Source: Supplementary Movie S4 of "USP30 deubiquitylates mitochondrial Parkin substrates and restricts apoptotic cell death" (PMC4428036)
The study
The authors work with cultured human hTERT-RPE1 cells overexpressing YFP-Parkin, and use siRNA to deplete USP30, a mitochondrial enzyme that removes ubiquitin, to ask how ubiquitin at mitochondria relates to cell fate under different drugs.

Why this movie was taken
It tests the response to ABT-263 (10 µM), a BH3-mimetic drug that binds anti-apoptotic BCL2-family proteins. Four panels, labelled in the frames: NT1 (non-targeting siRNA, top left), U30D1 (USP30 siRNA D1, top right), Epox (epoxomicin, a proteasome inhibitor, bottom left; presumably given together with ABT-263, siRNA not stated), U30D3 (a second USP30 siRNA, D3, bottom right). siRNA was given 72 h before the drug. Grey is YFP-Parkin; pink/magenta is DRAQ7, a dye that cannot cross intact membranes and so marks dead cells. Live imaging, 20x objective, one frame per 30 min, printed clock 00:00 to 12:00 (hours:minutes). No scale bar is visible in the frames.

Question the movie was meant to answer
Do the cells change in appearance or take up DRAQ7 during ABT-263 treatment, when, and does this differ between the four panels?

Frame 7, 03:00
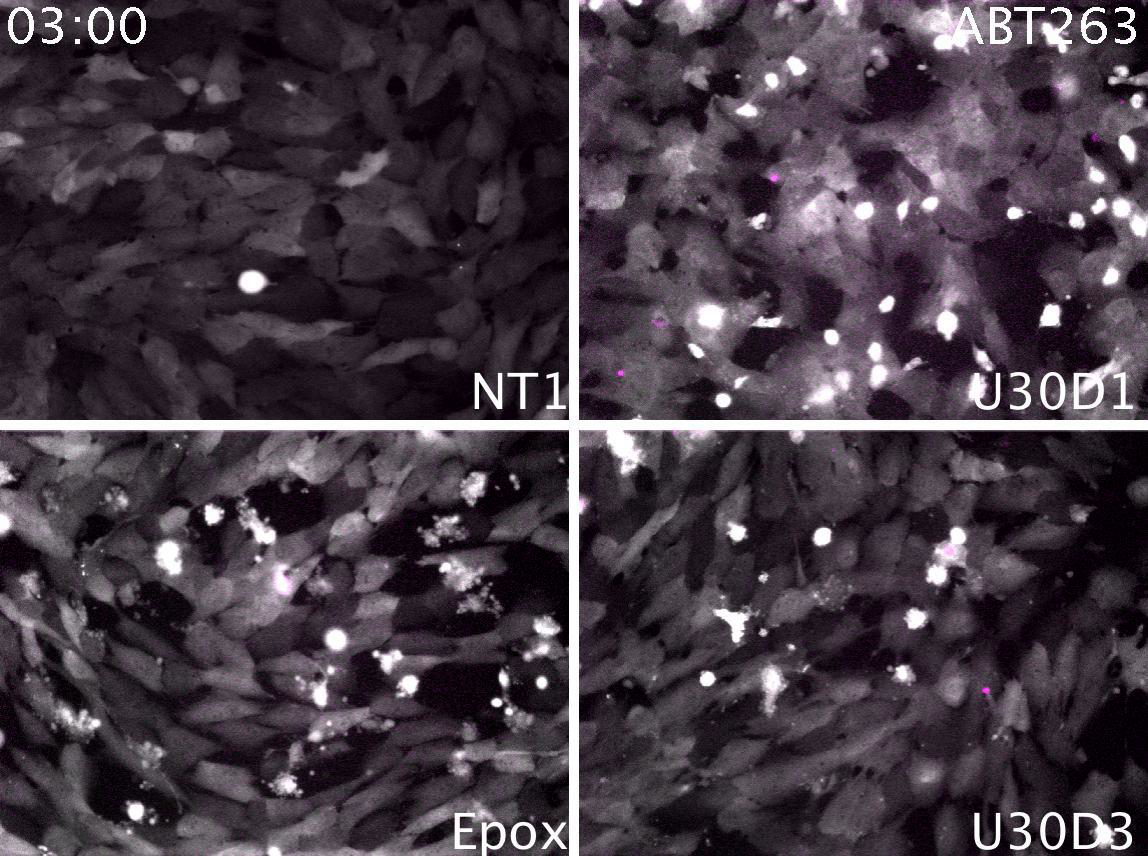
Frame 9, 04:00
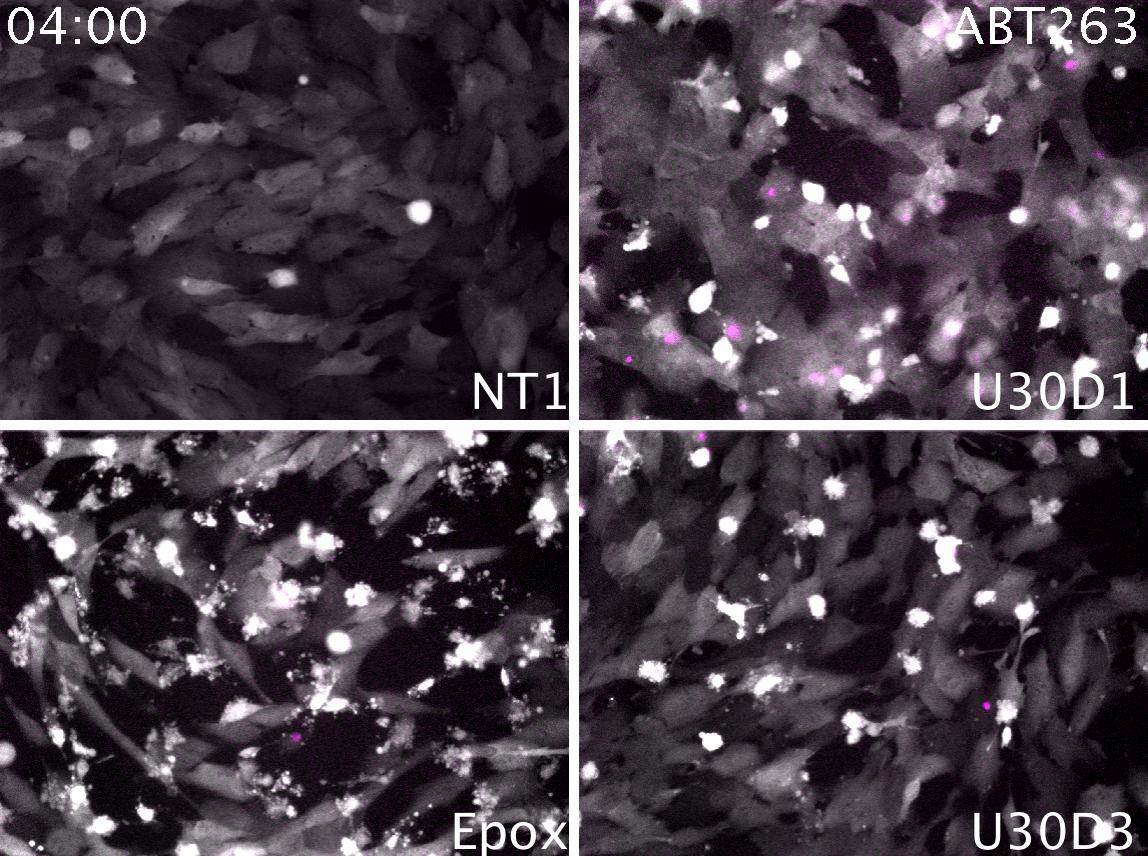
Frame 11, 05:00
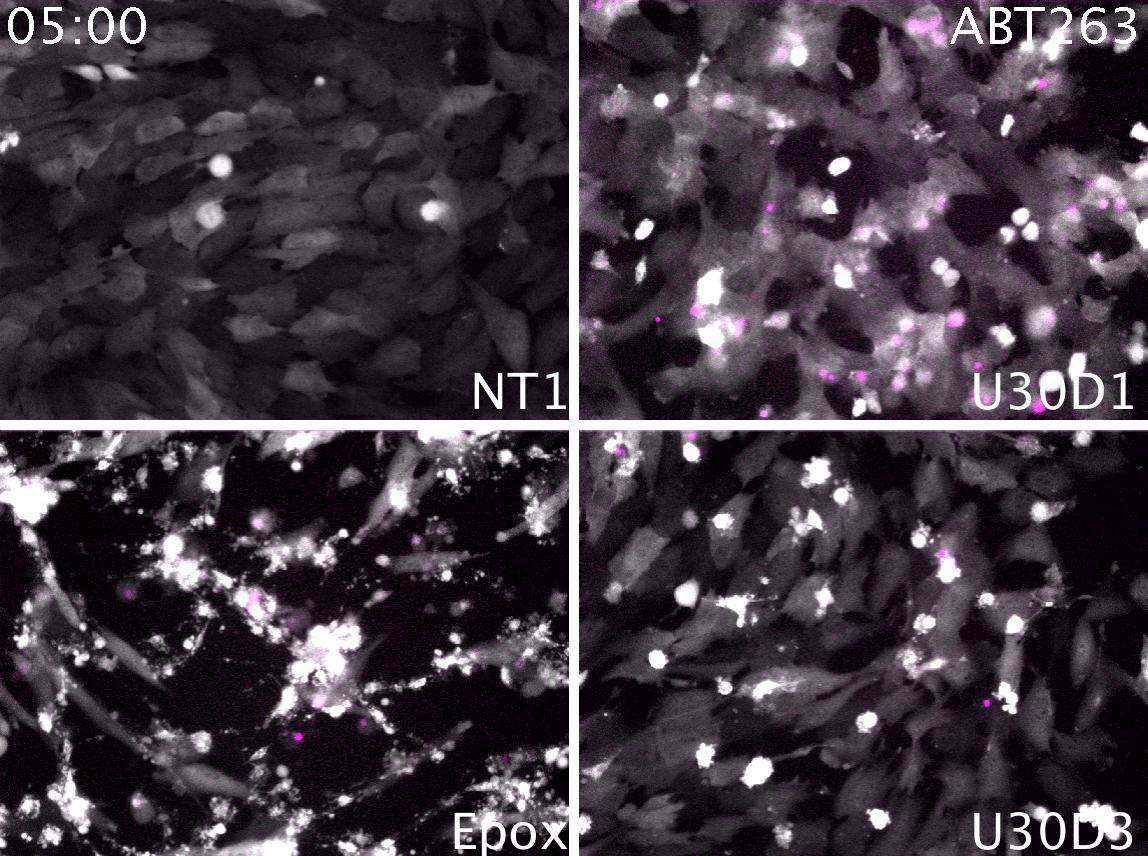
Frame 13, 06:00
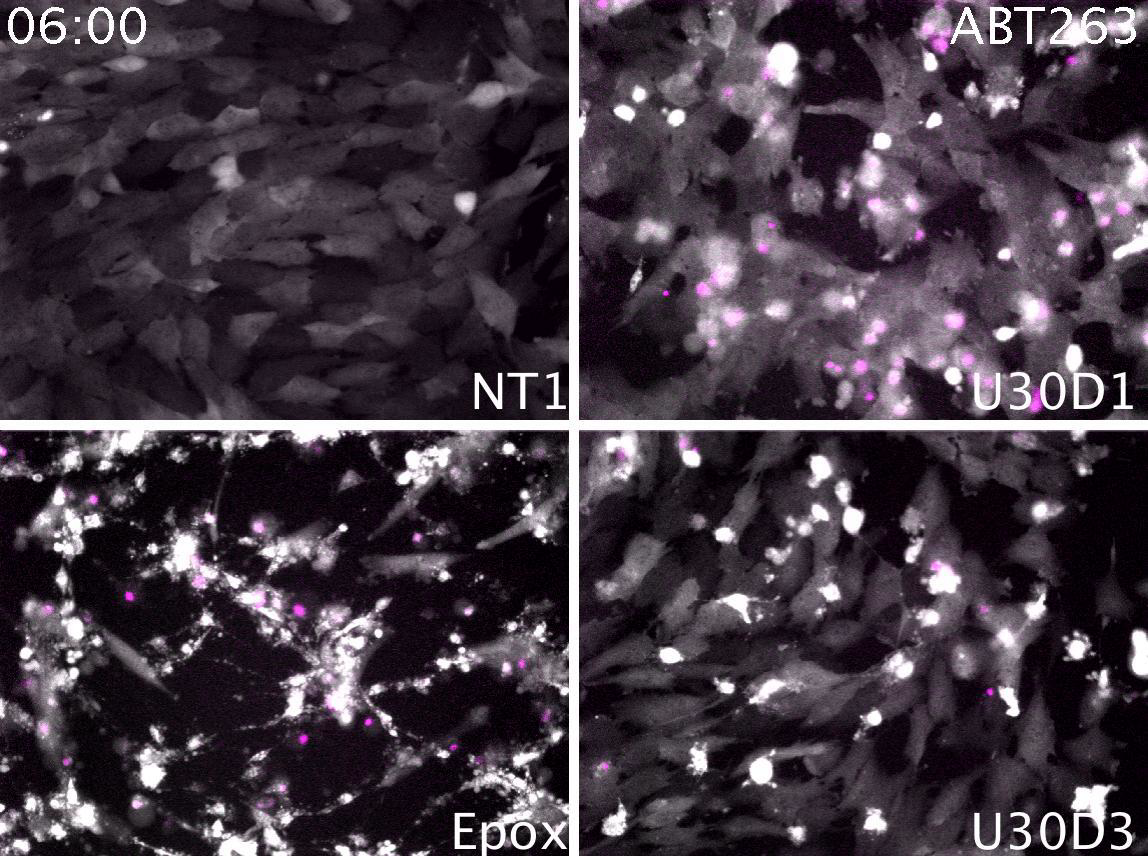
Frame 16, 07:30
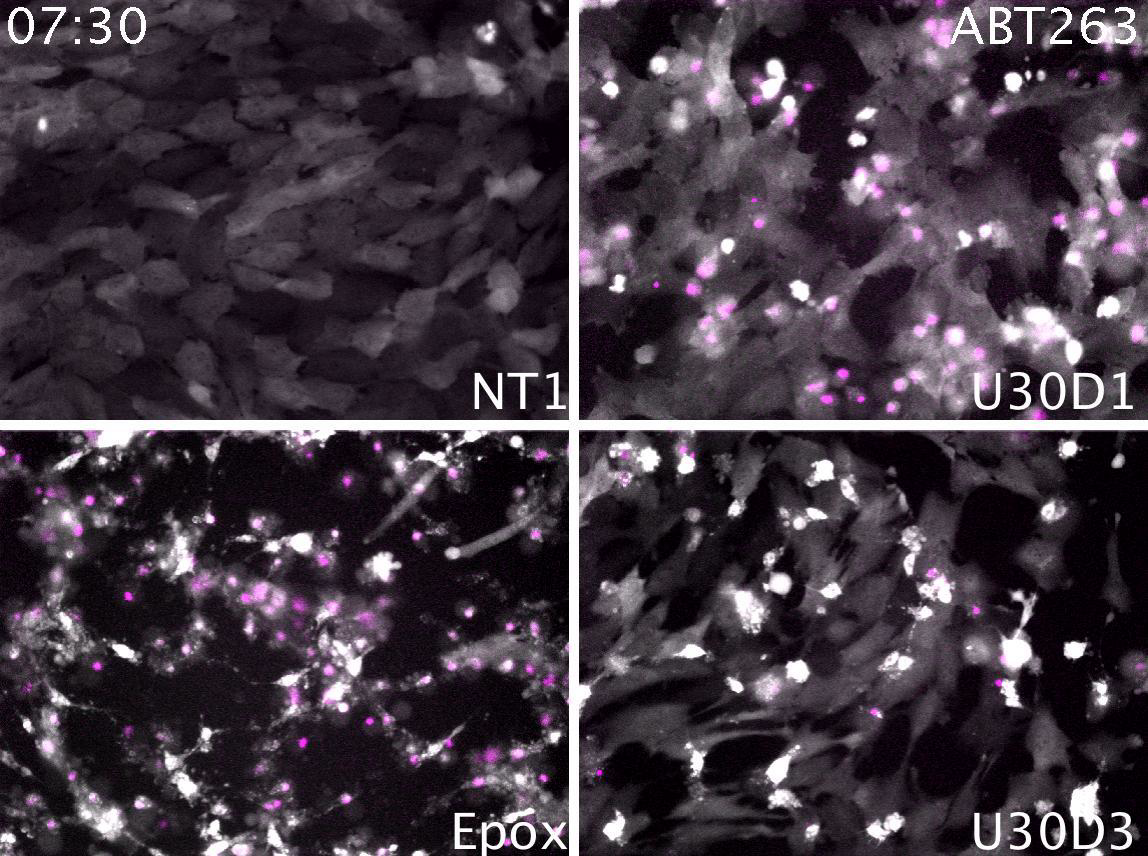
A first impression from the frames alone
Two siRNAs against the same gene give similar collapse but very different delays to membrane rupture. Frames: U30D1 corpses dim and become DRAQ7-positive from about 04:00, some two to three hours after the first wave of collapse. U30D3 corpses collapse from 02:30-03:00, stay very bright in YFP-Parkin, and become DRAQ7-positive in numbers only around 10:30-12:00. Known: secondary necrosis is a regulated step that can depend on NINJ1 or gasdermin E. Inference: the early step may reflect USP30 loss, while the late step may depend on siRNA off-targets, cell density or starting health, so DRAQ7 alone would misrank the two siRNAs.

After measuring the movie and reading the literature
Same gene silenced, dead cells leak at different times
In one movie, dying cells given one USP30 siRNA let in a death dye about 2.5 hours after they shrink, while cells given a second siRNA against the same gene mostly stay sealed for more than 5 hours, but the gap is smaller with a sister drug and the dye order reverses in another cell line.

Two tests this claim needs cannot be run here: an isolated DRAQ7 channel before 12 h, and replicate ABT-263 fields at matched density. The finding is one field per condition.

Under ABT-263, cells shrink into bright bodies and later lose membrane integrity, admitting DRAQ7. The first reader said two USP30 siRNAs share the first step but differ in the second. The second half holds in this movie. Among corpses that could be scored at five hours, 69 of 74 in D1, 96 of 106 with epoxomicin, but 14 of 39 in D3 had taken up dye; about half the D3 tracks (43 of 82) were lost before scoring. Median delays are 2.5, 3.5 and 7.5 h. The gap survives changes of linking radius, threshold, image quadrant and collapse-time matching, and track-free counts agree. The first half is less exact: D1 starts with more round objects (19 versus 6) and collapses about 1.5 h earlier, and D3 uptake is gradual from about 6 h.

White YFP can hide dye: only 10-23% of spots placed on saturated D3 cores were recovered. Fig 4A shows the same fields at 12 h with DRAQ7 alone; aligned by eye, only two or three D3 spots were hidden and most white corpses were unstained. So the endpoint is real, while earlier D3 delays may be overstated.

The pattern is not a stable signature. With ABT-737 the medians are 3.0 versus 4.0-4.5 h (S5) and about 3 versus 4 h with overlapping intervals (S6); a more permissive dye test leaves 3.0 versus 3.0 and 2.5 versus 3.0 h. In U2-OS the dye order reverses, 14 D1 and 30 D3 spots at 6 h, and Fig 5D plots D3 above D1 in U2-OS and MCF7 in three experiments. These are dye counts, not delays.

The paper plots endpoints but not the delay. Its 12 h RPE1 bars slightly favour D1, with overlapping ranges for ABT-263, while cleaved PARP at 4 h favours D3. That fits the warning that DRAQ7 alone can misrank, but D1 collapsed earlier in this movie, so it is not a clean test.

Seen: different spacing of collapse and rupture. Untested: why. I favour well or transfection state plus some masking (about 55%), then an oligo-specific effect (about 28%). NINJ1 and GSDME were not examined. The nearest opened paper, on GSDME, already shows the two steps are separable; only this particular difference between siRNAs is left as new.

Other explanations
(a) Oligo-specific (off-target) effect on cell state or rupture, about 28%. For: same direction in three RPE1 movies; other oligo differences are visible: D1 about halves MIRO1 mRNA (S3C), D3 lowers MCL1 in the S4E blot and in U2-OS and MCF7 (Fig 5A). Against: no rescue; U2-OS dye order reversed; MCL1 acts upstream of rupture. (b) Display saturation as the whole cause, about 10%. For: 10-23% recovery on saturated cores; the permissive dye test removes the median gap in S5. Against: in S4 the gap stays 2.5 versus 6.5 h with that test, and the 12 h isolated channel agrees; Epox has 61 saturated corpses at 6 h yet a 2.5-3 h lag. (c) Tracking or focus loss, about 4%. For: 43 of 82 D3 tracks are uninformative at 5 h. Against: track-free counts agree. (d) On-target USP30 effect on rupture, about 3%: both oligos remove USP30 and Q6 behaves like D1.

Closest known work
PMC8720079 (opened at passages), nearest: GSDME loss delays impermeant-dye entry in apoptotic L929 cells without changing phosphatidylserine exposure. Same: early apoptosis and rupture are separable and variably spaced. Differs: a defined rupture gene. PMC12719073 (opened at passages): single siRNAs against the DUB UCHL3 lower MCL1 by seed off-target effects. Same: oligo-specific apoptotic behaviour for one DUB. Differs: no rupture timing. What is left as new is only the measured delay difference between these two USP30 siRNAs in one RPE1 movie. Abstracts only: PMC10657445, PMC12401683, PMC6288192, PMC12697764, PMC6030704.

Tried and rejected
Hidden dye as full cause: not supported at 12 h by the isolated channel, nor by permissive detection in S4, but cannot be tested earlier. Later collapse in D3 as the cause: matched collapse times keep the gap (3.0 versus 8.0 h). Unsaturated corpses alone: too few in D3, 1-10 per frame; those at 4-7 h were 0 of 17 dyed summed over the hourly frames, which may repeat the same corpses. S6 count-based lags: unusable, zero or negative, because bright living cells cross the threshold at 0 h. S3: not counted because Parkin puncta mimic bright objects.

